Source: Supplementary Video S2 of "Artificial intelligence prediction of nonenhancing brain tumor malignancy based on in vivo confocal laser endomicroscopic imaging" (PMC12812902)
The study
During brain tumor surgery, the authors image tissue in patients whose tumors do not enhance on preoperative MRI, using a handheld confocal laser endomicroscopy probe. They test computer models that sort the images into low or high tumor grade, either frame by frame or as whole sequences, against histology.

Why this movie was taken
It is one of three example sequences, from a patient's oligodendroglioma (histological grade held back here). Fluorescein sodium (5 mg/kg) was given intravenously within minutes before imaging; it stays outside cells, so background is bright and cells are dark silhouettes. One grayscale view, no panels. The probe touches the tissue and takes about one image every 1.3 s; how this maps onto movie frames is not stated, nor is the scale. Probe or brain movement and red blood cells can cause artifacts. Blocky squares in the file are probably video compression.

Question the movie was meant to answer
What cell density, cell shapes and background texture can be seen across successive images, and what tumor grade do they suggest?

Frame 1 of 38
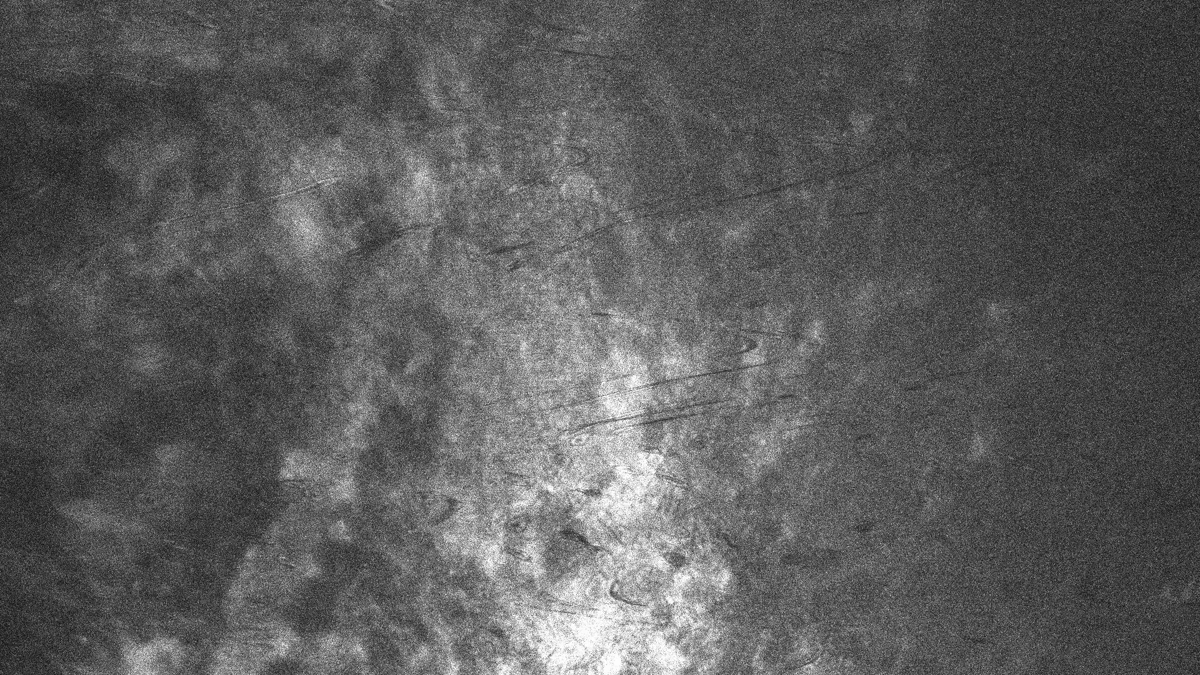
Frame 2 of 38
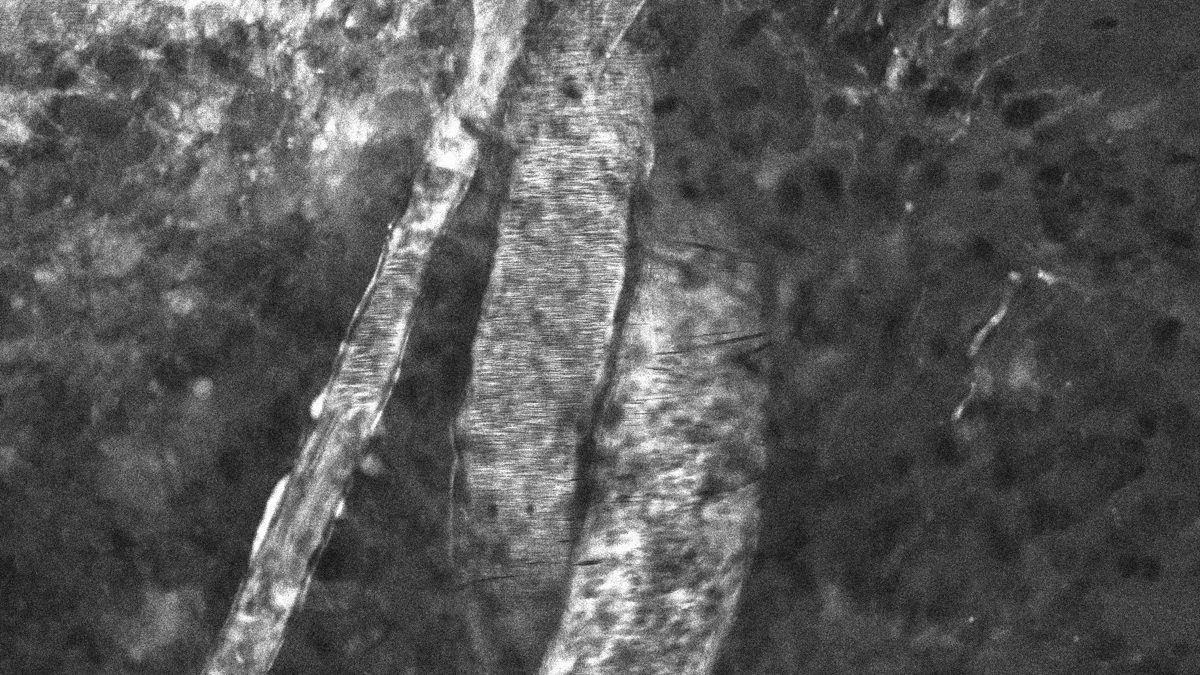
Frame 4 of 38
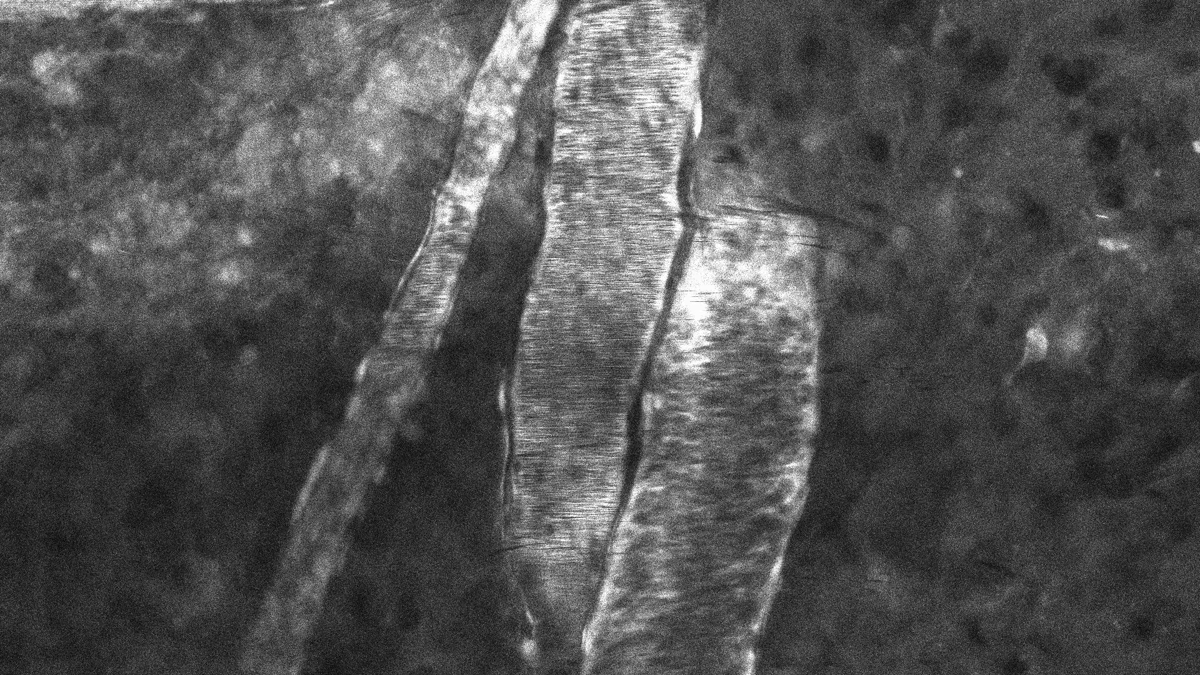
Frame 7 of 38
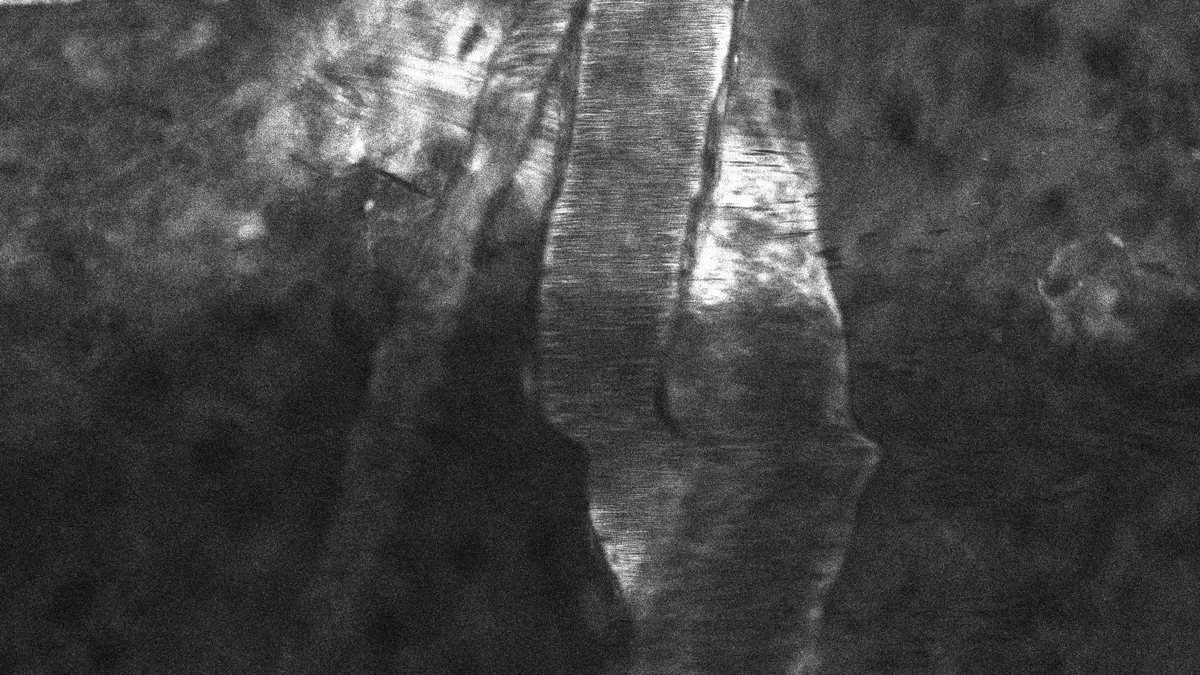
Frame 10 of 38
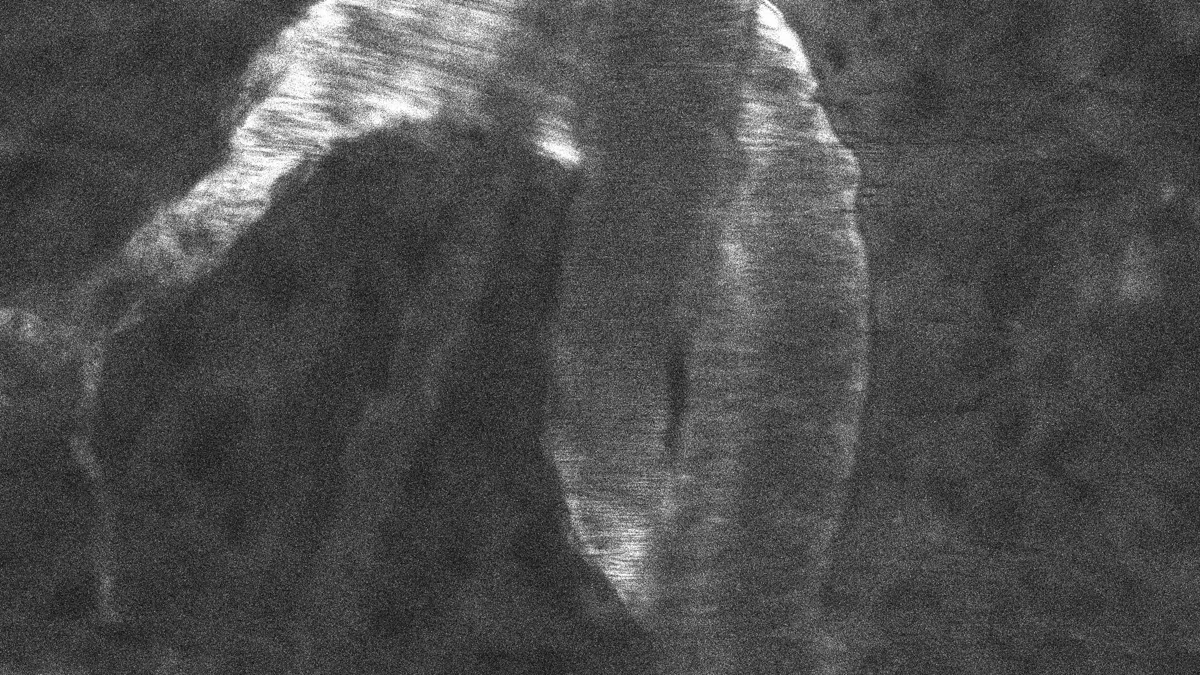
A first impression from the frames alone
The frames appear to be sorted by filename as text rather than by time. Seen: frames 1, 12, 23 and 33-36 share a dye-rich layout, frames 11/13 and 22/24 continue as if uninterrupted, and frame 38 nearly overlies frame 2. Inference: sorting 38 images named without zero padding as text puts images 2 and 3 at positions 12 and 23, and images 4-9 at positions 33-38, exactly where the breaks lie. A chance or repeated physical return to one spot at exactly those positions is unlikely. This matters because the study scores whole sequences: a model fed this order would see false jumps. Whether the study's model input had this order is unknown.

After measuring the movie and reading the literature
Movie frames are in filename, not time, order
The jumps in this brain-tumor movie fall where they would if numbered images had been sorted as text (1, 10, 11 … 19, 2, 20 …), and putting them back in number order joins the scenes at all six broken places.

No filenames, timestamps or model inputs could be seen, so the cause is inferred from pictures alone.

A confocal probe resting on living brain drifts, so successive images should overlap: the same vessels slide across the field. Here they do so for about ten frames at a time; then a dye-rich field with red-cell streaks intrudes for one frame, and the vessel view resumes. I measured overlap as peak correlation allowing for shift. Frames 11 and 13 match at 0.63, while frame 12 matches them at only 0.23 and 0.26. Frames 12 and 23 instead match frame 1 (0.60, 0.75) and are the strongest intruders among 36.

If images 1-38, numbered without leading zeros, are sorted as text, images 2 and 3 land at positions 12 and 23, and images 4-9 at 33-38. Undoing that sort creates six joins, all six above the level of distant pairs, though two only just. Mean similarity rises from 0.733 to 0.776, first of 7,770 same-form alternatives. With only the undamaged frames 1-26, positions 12 and 23 rank first of 300. Against this, one removed link (1-2, 0.61) was good, and among free orders of the seven blocks the restored order ranks 61 of 5,040, because the opening fields look alike.

Compression ruined frames 33-38, yet their newly coded blocks begin like frame 1 and end over the vessels of frame 2 (frame 38 to 2, r 0.70). Figure 4A looks like a clean image from this stretch (by eye).

The paper's other two movies give mixed support. Video1 fits images numbered 2-32, and its last frame's new blocks match its first frame at 0.76 against 0.52 for the next best. But only 2 of its 5 created joins exceed distant-pair level, and its positions rank 13 of 4,495 and 2 of 300. Video3 has one break at the right place for images 3-18, but the predicted rejoining is absent (0.21); it decides nothing.

I put text sorting at about 96% for this movie and 85% for Video1. The paper does not report it; it says positional encoding maintains temporal order, and none of its five figures shows frame order. The nearest endomicroscopy paper opened registers video frames for mosaics; the passages read do not check order. This is a familiar file-handling pitfall and says nothing new about tumors. It means this movie should not be read as a time course. Whether the model saw the same order is unknown; a frame-shuffling control would tell whether order mattered.

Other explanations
1. True acquisition order, with the probe returning to one spot: about 3% for the main movie. It must return at exactly 12, 23 and 33 and then resume the interrupted path twice. For it: 1-2 is itself a good join (0.61) and tissue contact can be lost and regained.
2. Codec or decoder misordering: under 1%. Damage starts near frame 27, while intruders 12 and 23 are clean; it would not be expected to act at intervals of about ten (inference).
3. Intruders are only motion or blood frames: rejected for the main movie, where 12 and 23 match frame 1 (0.60, 0.75). Not excluded for Video1 frames 11 and 22 taken alone (about 15%), although the match of the tail to frame 1 there is hard to explain this way.
4. Deliberate editing: under 1%; not mentioned in text or captions.

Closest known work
Opened:
- PMC12812902 (source): same movies; asserts that temporal order is maintained and useful; does not report or test frame order.
- PMC5973979 (passages): nearest in method. It registers overlapping endomicroscopy video frames to build mosaics for super-resolution. Same: frame-to-frame registration. Different: the passages read do not check whether frames are in order.
- PMC9451600 (passages): CONVIVO acquisition at 1.26 s per frame; the passages read have nothing on file order.
- PMC12295846 (word search only): no match for shuffling, sorted, frame order, temporal order or sequential.
Not opened, search listing only: PMC6043805, PMC8147727, PMC6603166, PMC6616132, PMC11089148.
Text sorting of unpadded numbers is a familiar programming pitfall (established knowledge, not from a paper found here). What is left as new is only its identification in this published movie. Searches cover titles and abstracts only.

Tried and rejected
Starting numbers 0 and 2-9 for the main movie (all below file order; 10 equals file order). Starting number 1 for Video1 (0.4666, worse than file 0.4895). For Video3, 1 and 2 are worse and 3 is only marginally better than file order (0.4701 vs 0.4686), so no claim is made. Whole-frame NCC for Video1's damaged tail (31-1 0.32, 73rd percentile) was too weak, hence the newly-coded-block test. Among 720 Video1 block orders the predicted one ranks 3. Registration of Figure 4A and metadata checks were not possible: no paper-labelled figure or video files were found in the sandbox.

